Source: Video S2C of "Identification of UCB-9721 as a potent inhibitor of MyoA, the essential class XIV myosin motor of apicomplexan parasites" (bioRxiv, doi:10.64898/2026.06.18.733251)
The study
The authors look for small molecules that act on MyoA, the class XIV myosin motor used for gliding by Toxoplasma gondii and related parasites, and use docking, mutated motors and compound analogues to study how they bind.

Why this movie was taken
It is one of a set of three in vitro motility assays comparing wild-type TgMyoA (S2A) with two point mutants (S2B, S2C). This one uses recombinant TgMyoA in which glutamate 275, a residue lining the modelled compound-binding pocket, is changed to alanine (E275A). It is a cell-free assay: purified myosin is adsorbed to a glass surface and fluorescently labelled actin filaments lie on top. The bright short rods and dots on the dark background are actin filaments; the myosin is not visible. Single greyscale panel, no clock or scale bar; frame interval and pixel size are not stated. The text implies no inhibitor (vehicle only), but the caption does not say so.

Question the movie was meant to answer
What do actin filaments do on a surface coated with the E275A mutant motor, and does the mutant motor work?

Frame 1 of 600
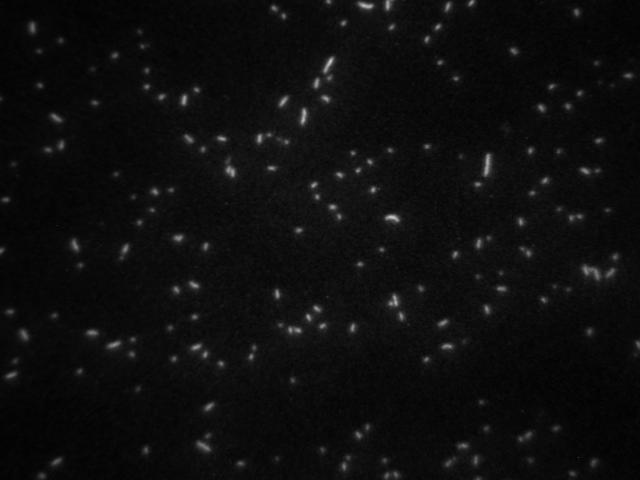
TgMyoA is a small, single-headed motor that, in the parasite, is anchored beneath the plasma membrane and drives actin rearward to power gliding. This assay strips that down to two main parts: E275A heads fixed to glass, and labelled actin filaments free to be carried over them. Normally each head binds ATP, lets go of actin, hydrolyses the ATP, rebinds and swings its lever as phosphate leaves. Wild-type TgMyoA is known to be fast and to spend little of each cycle strongly bound, so smooth gliding needs several heads sharing a filament. Losing glutamate 275's acidic side chain could leave this cycle intact, slow it, or trap heads on or off actin. That matters because a pocket mutant is informative about compound binding only if it still works as a motor.

Here many separate filaments, mostly short rods and near-dots with a few longer ones, lie flat and in focus, so actin is probably held at the surface. They point in many directions, as expected without imposed alignment. One short filament is clearly arched; actin is stiff at this scale, so heads may be bending or pinning it, though it may simply have landed that way. A single frame cannot separate gliding from rigor-like binding or passive adhesion; displacement along filament axes will decide.

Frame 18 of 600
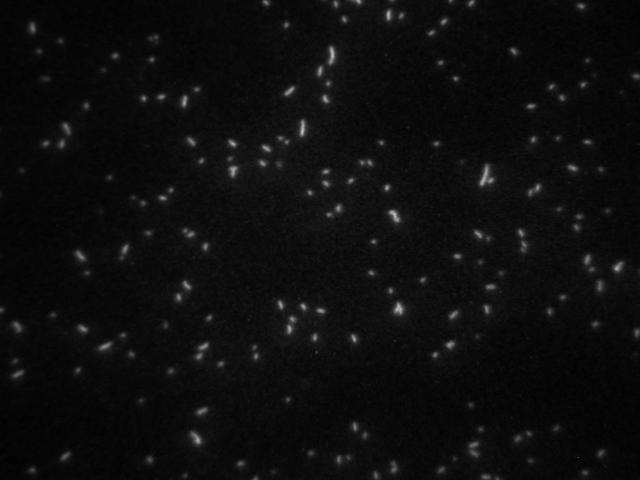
E275A TgMyoA is working as a motor: over these 17 frames the surface heads carry many filaments along their own long axes, the longer ones by roughly half to one filament length. Neighbouring filaments travel in opposite directions while a minority stay put, which rules out flow or stage drift; each filament's polarity probably sets its direction. The mutant must therefore still complete its ATP-driven cycle, but slowly: in the wild-type companion movie filaments cover nearly eight times as far per frame, a real deficit if both were filmed at the same rate.

The arched filament is not gliding away. It stays at its site and changes from an arch to a tilted S, its free part swinging while one end hardly moves, so it is probably snagged near that end. A long filament in the upper field curves at its leading end, probably as new heads capture the freely fluctuating tip. The stationary filaments may be held by inactive heads or bare glass. One near-dot disappears abruptly, probably by detaching, since a very short filament reaches few heads and these low-duty motors can all let go together.

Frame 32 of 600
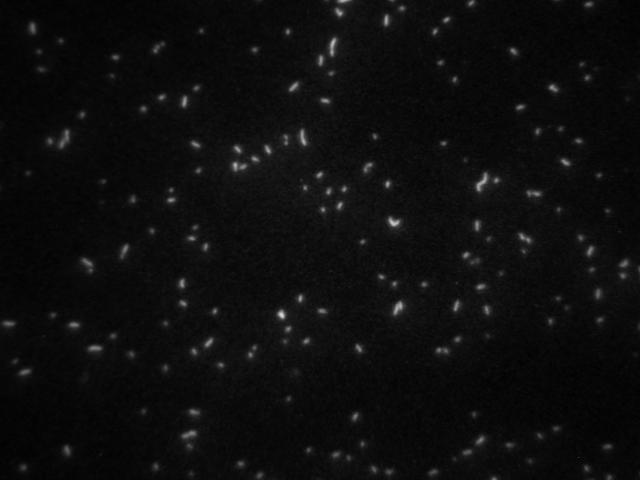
The E275A heads keep cycling at what looks like a steady pace: filaments again advance along their own axes, the longer ones by about half a length in 14 frames. Two long filaments in the upper part of the field move in opposite directions, and several short rods travel about as far, so speed probably depends more on each head's cycle than on how many heads a filament spans.

The snagged filament folds from its tilted S into a tight U while one end keeps its place. That end is probably its leading tip, held at one spot while heads push the rest of the filament against it. The longest filament stays straight at first, then buckles into an S, a shape thermal bending alone would rarely give at this length. Two short filaments meet and overlap without visibly stopping.

Several rods stationary earlier are still fixed, which favours lasting attachment, perhaps to inactive heads or glass, over brief pauses. Most filaments remain on the surface, so the motors still retain actin while moving it.

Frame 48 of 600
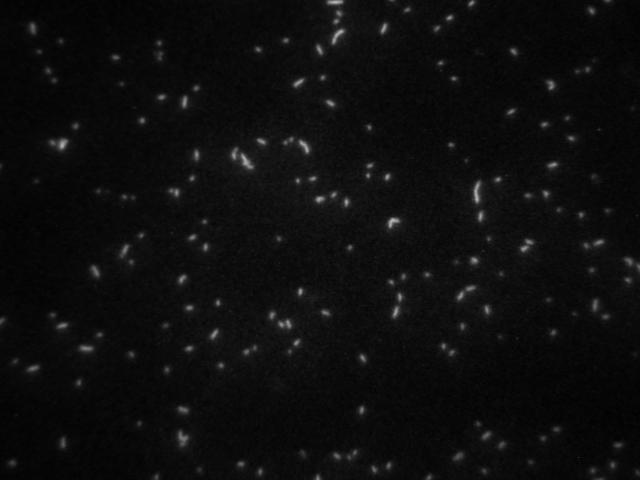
The E275A heads keep driving actin without an obvious change of pace, and filaments readily pass or separate from one another. A compact bright spot in the lower middle resolves into several short filaments moving apart. Nearby, a thick rod lengthens and then parts into two pieces end to end. Its early brightness favours two overlapping filaments carried in different directions or at different speeds, though motor-driven breakage is possible.

The longest filament loses its S-shaped buckle, passing through a hook and then a shallow arc as it advances. The resistance was therefore temporary: the obstructing heads probably let go, so actin's stiffness and continued pulling straightened it.

The snagged filament keeps one end at the same spot while the rest sweeps from U to S to inverted hook. Pinned filaments on active motors are expected to beat in this way when the push exceeds the buckling force (PMC12056559), so heads probably drive the sweep. A second filament is caught here: above centre, the long filament that had been gliding downward stops at its front around frame 44 while its rear keeps arriving, bowing it into an arc. Several rods remain fixed, consistent with lasting attachment.

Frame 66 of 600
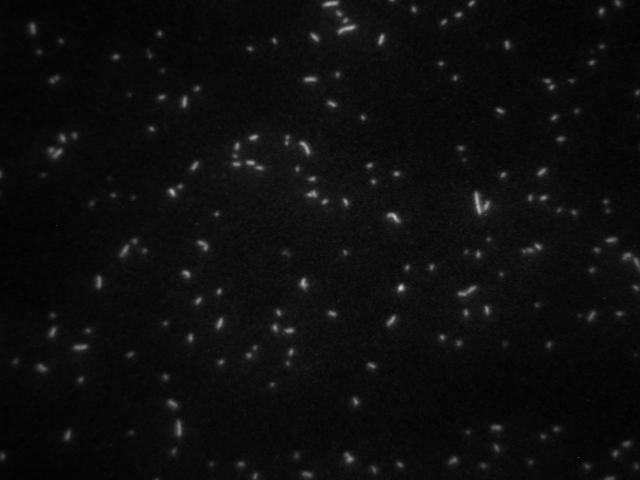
E275A heads continue to power gliding at a similar pace, and this interval shows clearly that filaments can cross while being driven in opposite directions. Right of centre, two rods lying nearly end to end slide together into one short, bright spot, then draw out into a longer, dimmer rod. Shortening and brightening followed by re-lengthening is best explained by two filaments passing, which strengthens the overlap reading over breakage for the earlier thick rod. Several bright clumps likewise resolve into separate rods.

The longest filament straightens and advances toward a short rod that moves the other way and slips alongside it, forming a V. The heads can therefore steer a filament around an obstacle, probably because each binds only briefly.

The snagged filament still keeps one end in place while its free part swings across, consistent with a tether near that end. The long filament that stopped above centre does not move on: its bow largely relaxes and it comes to rest, so it went from gliding to held, perhaps through meeting inactive or tightly bound heads. Other fixed rods remain fixed, so the stuck fraction is not visibly clearing.

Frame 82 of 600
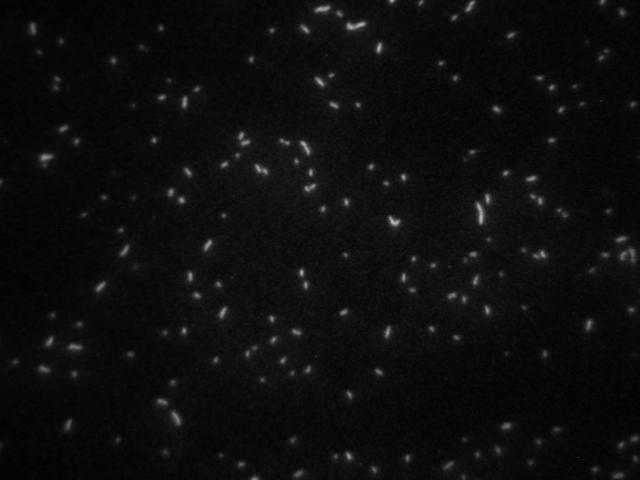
E275A heads continue to carry actin at a broadly unchanged pace, and several encounters now finish with the partners separating. The longer, dimmer rod right of centre opens a gap and becomes two filaments travelling apart, strongly supporting passing over breakage. Two compact bright spots nearer the centre also resolve into pairs. The longest filament advances by a little under half its length while its V-shaped neighbour slips past toward its rear, so the heads transport both without locking them together.

Left of centre, the hooked shape is a mobile rod that has run onto a rod held at one site. The two gather into a compact spot as they overlap, then show as one slanted rod while the mobile one emerges beyond the held one. A filament stuck to the surface therefore need not stop a moving one.

The snagged filament passes from hook to nearly straight to U while one end hardly shifts, which favours a local tether near that end over attachment along its length. Many fixed rods stay put, while one faint near-dot vanishes, probably by detaching.

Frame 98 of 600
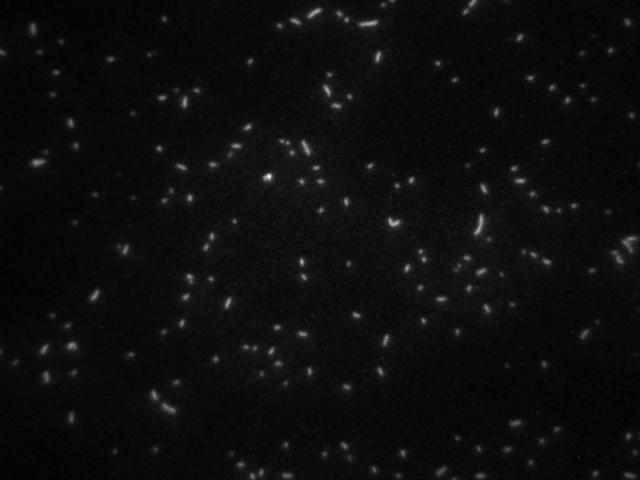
E275A heads keep gliding going at a similar pace: the longest filament advances about half its length, and short rods cover comparable distances. The V-shaped neighbour now clears its rear, travelling the opposite way, so that long encounter ends without the two binding together. The longest filament bows gently as it goes, probably because heads along it steer or resist slightly differently.

Left of centre, an angled pair of short rods closes up, lines up and then collapses into one very bright spot, best read as opposed filaments sliding over each other, though a single filament folding is possible. Further left, the slanted rod parts into two: the mobile filament glides clear while the held one stays at its site, so the parting is separation of two filaments rather than breakage.

The snagged filament stays in place and, unlike before, holds its U shape throughout. Its free part is probably now held by additional heads, or the push against the pinned end is balanced, so a single end tether may no longer suffice. Several fixed rods remain put, showing no release of the stuck fraction.

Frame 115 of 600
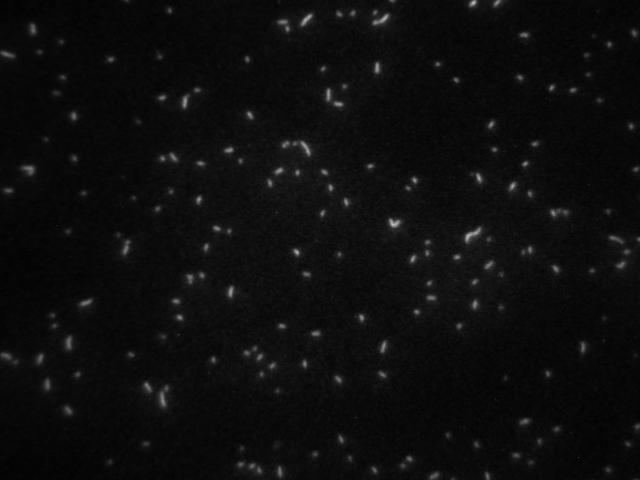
E275A heads go on transporting actin at about the same pace, with the longest filament advancing roughly half its length and many short rods covering a similar distance. The very bright spot left of centre first draws out into a curved rod, then gaps into two short filaments. That outcome makes my alternative of one folding filament unlikely and supports two filaments sliding past each other.

The longest filament turns as it glides: its leading end swings to a new heading and then hooks, while the rest follows into a shallow S. Heads ahead probably capture the free tip off-axis, and pushing from behind against brief resistance could deepen the bend. At lower left, a long rod also advances through a sharp turn.

The snagged filament again keeps its position and U shape, strengthening the case for more than one attachment. Several short rods also remain fixed among moving neighbours, so the stuck fraction is still local and persistent rather than a sign of the motors stalling generally.

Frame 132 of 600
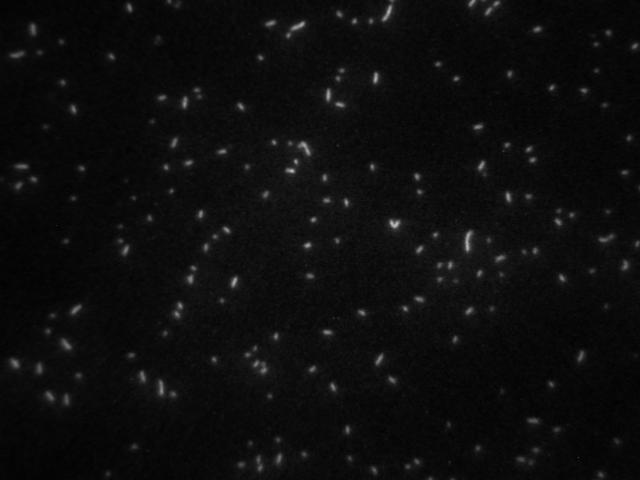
E275A heads carry the longest filament steadily through a turn: its tip keeps advancing, and its rear follows around a bend that stays almost fixed on the glass, leaving it straight on a new heading. An axial advance of about half its length, with no visible pause, favours off-axis capture of the tip over the resistance I suggested last time. The heads behind the tip probably limit sideways slip, so the body tracks the tip's path. Short rods cover about the same distance as before, so the mutant's pace shows no decline.

At lower left, the long rod moves one way while a short filament passes it in the opposite direction and comes clear. Near the left edge, a compact bright spot resolves into two diverging filaments, again without lasting attachment between partners.

The snagged U-shaped filament stays put with little change in shape, as expected if several sites hold it. Several isolated rods are also still fixed.

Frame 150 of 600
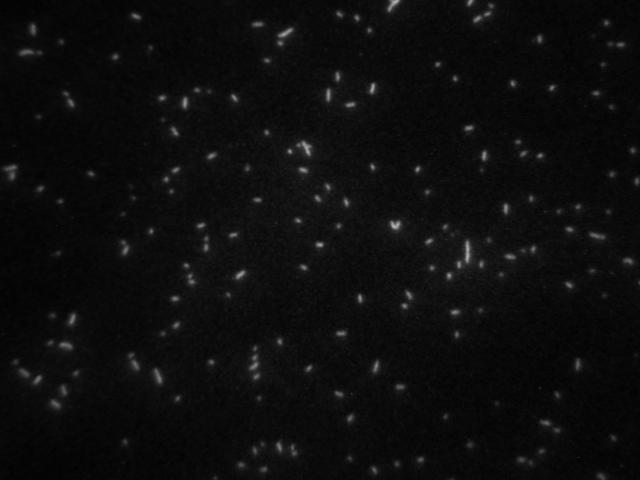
E275A heads still glide actin with no visible loss of pace. The longest filament advances about 0.4 of its length, and its rear finishes the turn, so the residual bow disappears and it runs straight. This fits the reading that its body follows the tip's path and relaxes once the bend is behind it.

Near the top, a long rod travels with what appears to be the same short filament just ahead, their spacing roughly kept. Two filaments of very different length moving together is a direct comparison, again suggesting that head kinetics, more than the number of heads engaged, set speed.

Just above centre, the filament that stopped gliding earlier is still held. The bent arm at its rear end swings into line, and a short neighbour then meets that end, forming a crossed shape. The arm is probably a separate short filament, because that end looked straight until a near-dot glided onto it. The U-shaped filament and several isolated rods remain fixed.

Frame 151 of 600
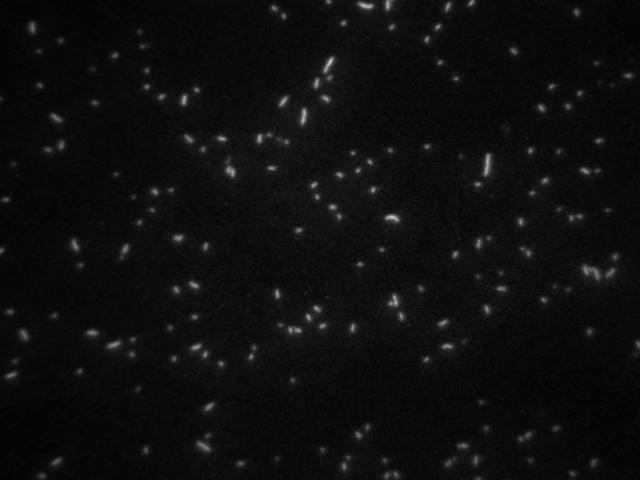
The E275A system does not do anything in this one-frame step: frame 151 is the first frame again, with every filament back where it began, so the recording has restarted. The simultaneous change of place by almost all mobile filaments is therefore neither a burst of motor activity nor detachment and rebinding. The fixed rods look unmoved only because they held the same sites from the start to frame 150. The snagged filament appears as an arch rather than a U, and the filament held above centre is missing from its site, because both are shown as they were before those changes happened. Comparing the two frames does summarise the run: mobile filaments ended far from their starting points, a minority never left them, and one long filament glided in and became held.

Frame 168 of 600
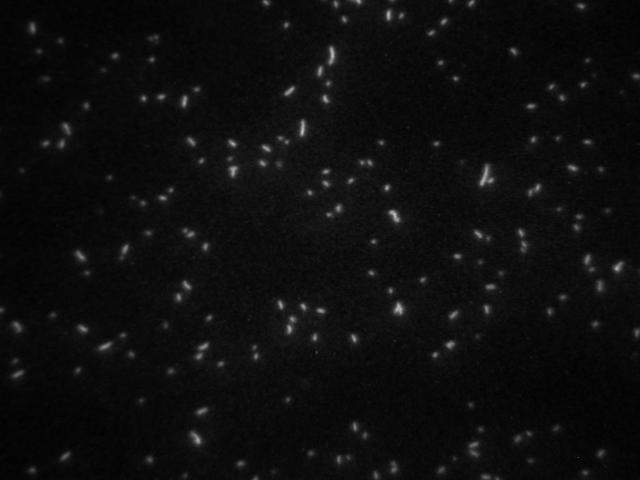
The E275A system is replaying its first run, here frames 1 to 18, so this adds no independent evidence about pace or attachment. The long straight filament right of centre again advances roughly 0.4 of its length in 17 frames. Near the top, a long rod and the shorter one behind it move together while another rod travels the opposite way, all covering similar distances.

A second look shows the first encounter of the longest filament: a short filament comes the other way and slips across its leading end without stopping it. Below centre, several short filaments converge into a bright clump, while one near-dot emerges and moves away. At the right, a tight group separates into distinct rods. Heads thus carry filaments through crowding without locking them together.

The snagged filament keeps one end in place while its free part swings, turning its arch into a tilted S, as expected of a tether near that end. Many isolated rods and dots remain fixed.

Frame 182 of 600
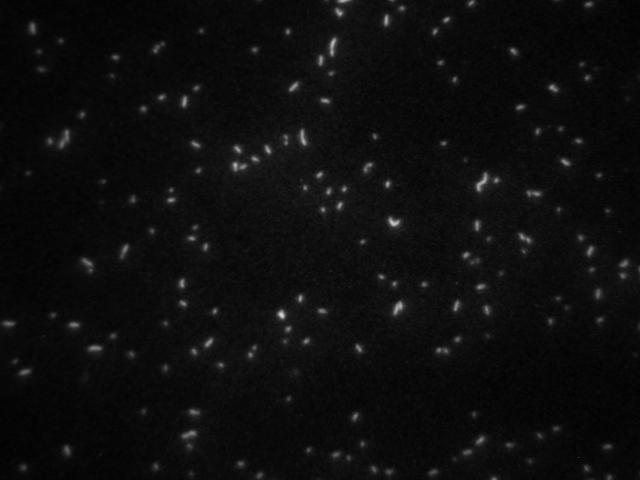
The E275A system is still replaying its first run, here frames 18 to 32, so this adds no independent evidence. Near the top, the long rod and the shorter one behind it still advance together, while the rod below them covers a similar distance the other way.

The long filament right of centre moves forward by about a third of its length and changes from straight to S-shaped. Its short neighbour draws clear before the bend becomes pronounced, so lasting attachment between them is unlikely to be the cause. Heads probably steer the tip off-axis, perhaps with brief resistance ahead.

Below centre, several short rods form a chain, merge into a curved rod and then shorten into a very bright spot with one short filament just beyond. This fits opposed filaments sliding over each other, though they have not yet separated.

The snagged filament folds from S to U about its fixed end. The shift of its free part is large beside that end's, which points to an end tether rather than one at mid-length. Other fixed rods show no release.

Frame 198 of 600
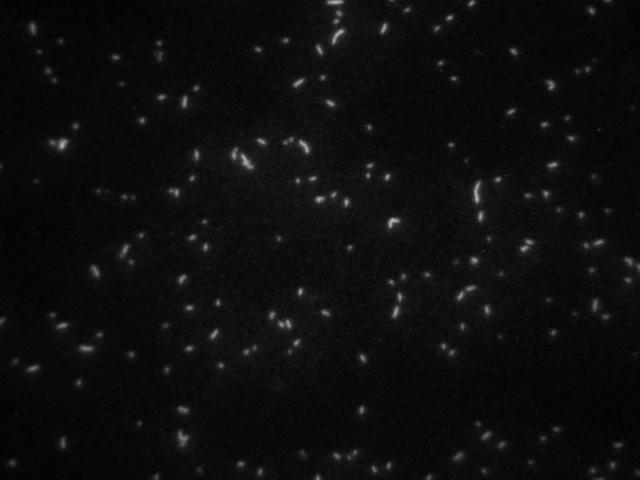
The E275A system is still replaying its first run, here frames 32 to 48, so this adds no independent evidence. The merger below centre finishes: the very bright spot opens into a hooked chain, then separates into short filaments, as expected if they were sliding over one another. To its right, a thick rod lengthens and parts into two pieces end to end; a second look shows separate filaments converging there beforehand, which favours an overlapping pair over breakage.

The long filament right of centre advances by about half its length while its S becomes a hook and then a shallow arc. The bend passes toward its rear and relaxes, so the disturbance was temporary. A short filament now approaches its leading end from the opposite direction.

The snagged filament goes from U to S to inverted hook as its free part sweeps across a fixed end. Such ordered sweeping suggests that heads drive it, with thermal motion adding jitter. Other isolated rods stay fixed, and the long filament above centre stops and bows as before.

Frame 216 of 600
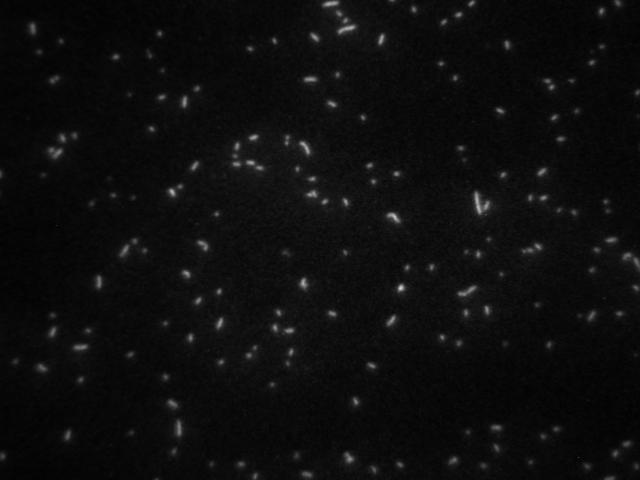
The E275A system is still replaying its first run, here frames 48 to 66, so this adds no independent evidence. The heads carry the long filament right of centre forward by about 0.4 of its length, and the short filament coming the other way slips alongside to form a V. Nearby, two rods slide together into one bright spot and then draw out into a longer, dimmer rod.

The snagged filament swings its free part across while one end keeps its place, and by the middle of the interval it is back to an arch much like its first shape. One complete sweep and return thus took nearly 60 frames, which looks more like motor-driven beating than random flexing. Farther left, the long filament that had just stopped loses most of its bow and rests at its new site. The main conclusion stands on the single run: the mutant motor drives actin steadily, with a persistent stuck fraction that can gain members.

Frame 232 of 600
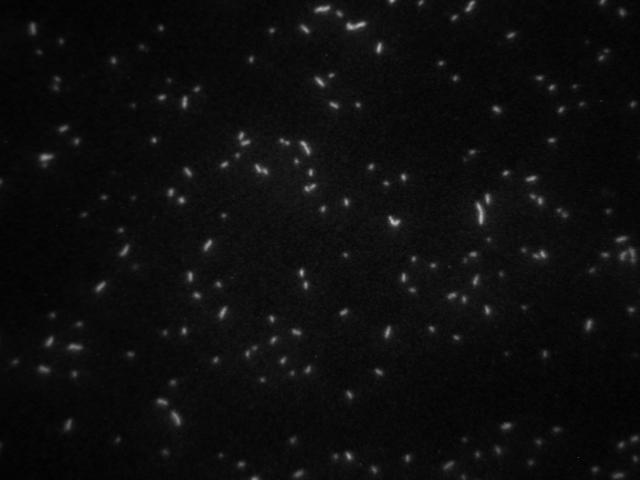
The E275A system does nothing new here: the first run's motility is still being replayed, now matching frames 66 to 82. The longest filament again advances just under half its length while its V-partner slips toward its rear. The dimmer rod nearby parts into two, and the snagged filament goes from hook to nearly straight to U about its fixed end. The replay adds no independent evidence about pace or attachment.

A second look supports two readings. Left of centre, the hook, compact spot and slanted rod are stages of one mobile rod crossing a held one, since the held rod never leaves its site. Nearer the centre, one compact spot splits into a pair, but the lower partner moves away, turns side-on and comes back toward the other. Such a short filament probably reaches very few heads and can pivot about one, while longer filaments, held at more points, keep their heading better. Loose thermal drift is also possible.

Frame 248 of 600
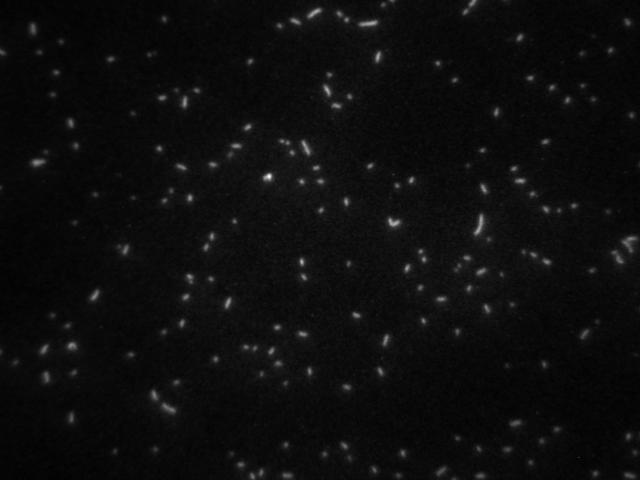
The E275A system is still repeating its first run, now matching frames 82 to 98, so this adds no independent evidence. As then, the longest filament advances about half its length while its former V-partner clears its rear, and the angled pair collapses into the bright spot that earlier resolved into two filaments. The snagged U and several isolated rods stay put.

A second look adds two details. Just below centre, two short rods travel the same way in tandem and their gap widens slightly. The leader covers about the same distance as the longest filament, so pace varies modestly even between similar short filaments, probably through chance differences in head number, orientation or drag.

At left, where one rod parts into two, the front piece advances while the rear hardly moves. This is the mobile filament leaving the held one it had crossed; both were separate before they met, so the parting is not breakage.

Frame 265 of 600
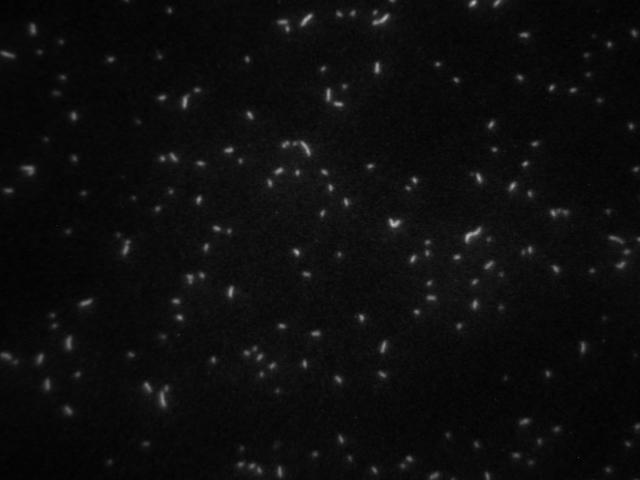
The E275A system is still replaying its first run, now matching frames 98 to 115, so this adds no independent evidence. The longest filament again advances about half its length and hooks at its leading end, the bright spot resolves into two short filaments, and the snagged U and several isolated rods stay put.

A second look shows more about short filaments. In the tandem pair just below centre, the leader keeps advancing while the follower barely progresses and turns toward sideways, so their gap widens. Another short rod farther below swings through several orientations with almost no net travel. Both fit the earlier pivoting idea: with few heads in reach, one remaining attachment can let the rod swivel instead of glide. For the follower, a local hold-up therefore explains the widening better than the modest pace variation I proposed, though thermal motion may supply the swivel.

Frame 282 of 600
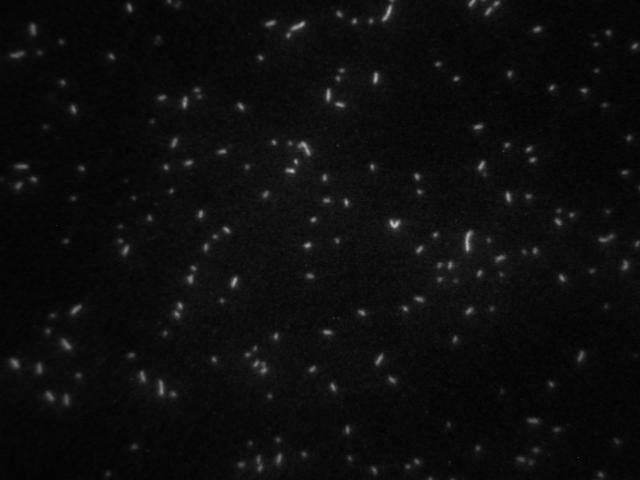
The E275A system is still replaying its first run, now matching frames 115 to 132, so this adds no independent evidence. The longest filament again advances about half its length around its bend, the opposed filaments at lower left pass and come clear, and the snagged U stays put.

A second look shows two ways short actin can travel below the longest filament. Two short rods go the same way in tandem with their spacing nearly constant, showing that short filaments can glide together at similar speeds. Close by, another short rod swings nearly side-on and then partly back while moving a little less than its own length. That is not far short of the tandem pair's travel, so it is unlikely to be held at one point. It probably keeps changing heading because a short rod touches few heads at a time, with thermal motion adding swing between attachments.

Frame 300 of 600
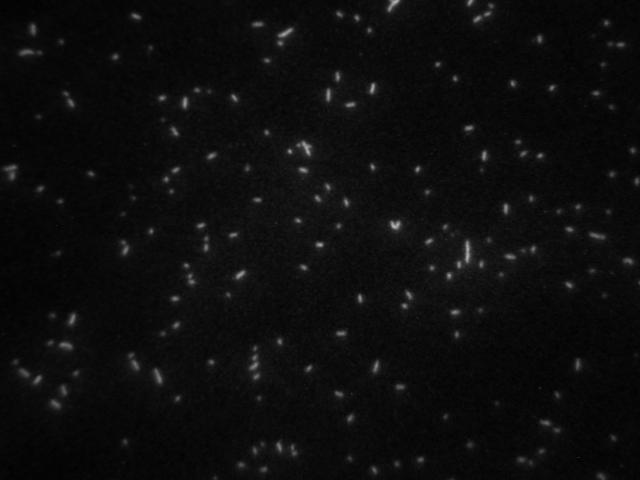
The E275A system is still replaying its first run, now matching frames 132 to 150, so this adds no independent evidence. The longest filament again loses its bow as it advances about 0.4 of its length, the arm on the held filament above centre swings into line and a short neighbour meets it, and the snagged U keeps its place.

A second look follows the short filaments below the longest one. The near-dot that led the earlier tandem pair has stopped, while the rod behind it moves roughly its own length and rotates progressively from nearly side-on to steep as it closes the gap. Travel combined with one-way rotation suggests that heads capture its tip off-axis, or that the stopped near-dot deflects it. A very short filament can thus switch from gliding to stalled, probably because one or two unproductive heads are enough to hold it. To the right, the rod that swung side-on in the previous interval now glides steadily with a faint near-dot following it, so its swinging did not mark a lasting tether. Rotation alone does not identify a tether; lack of net travel is the better sign.

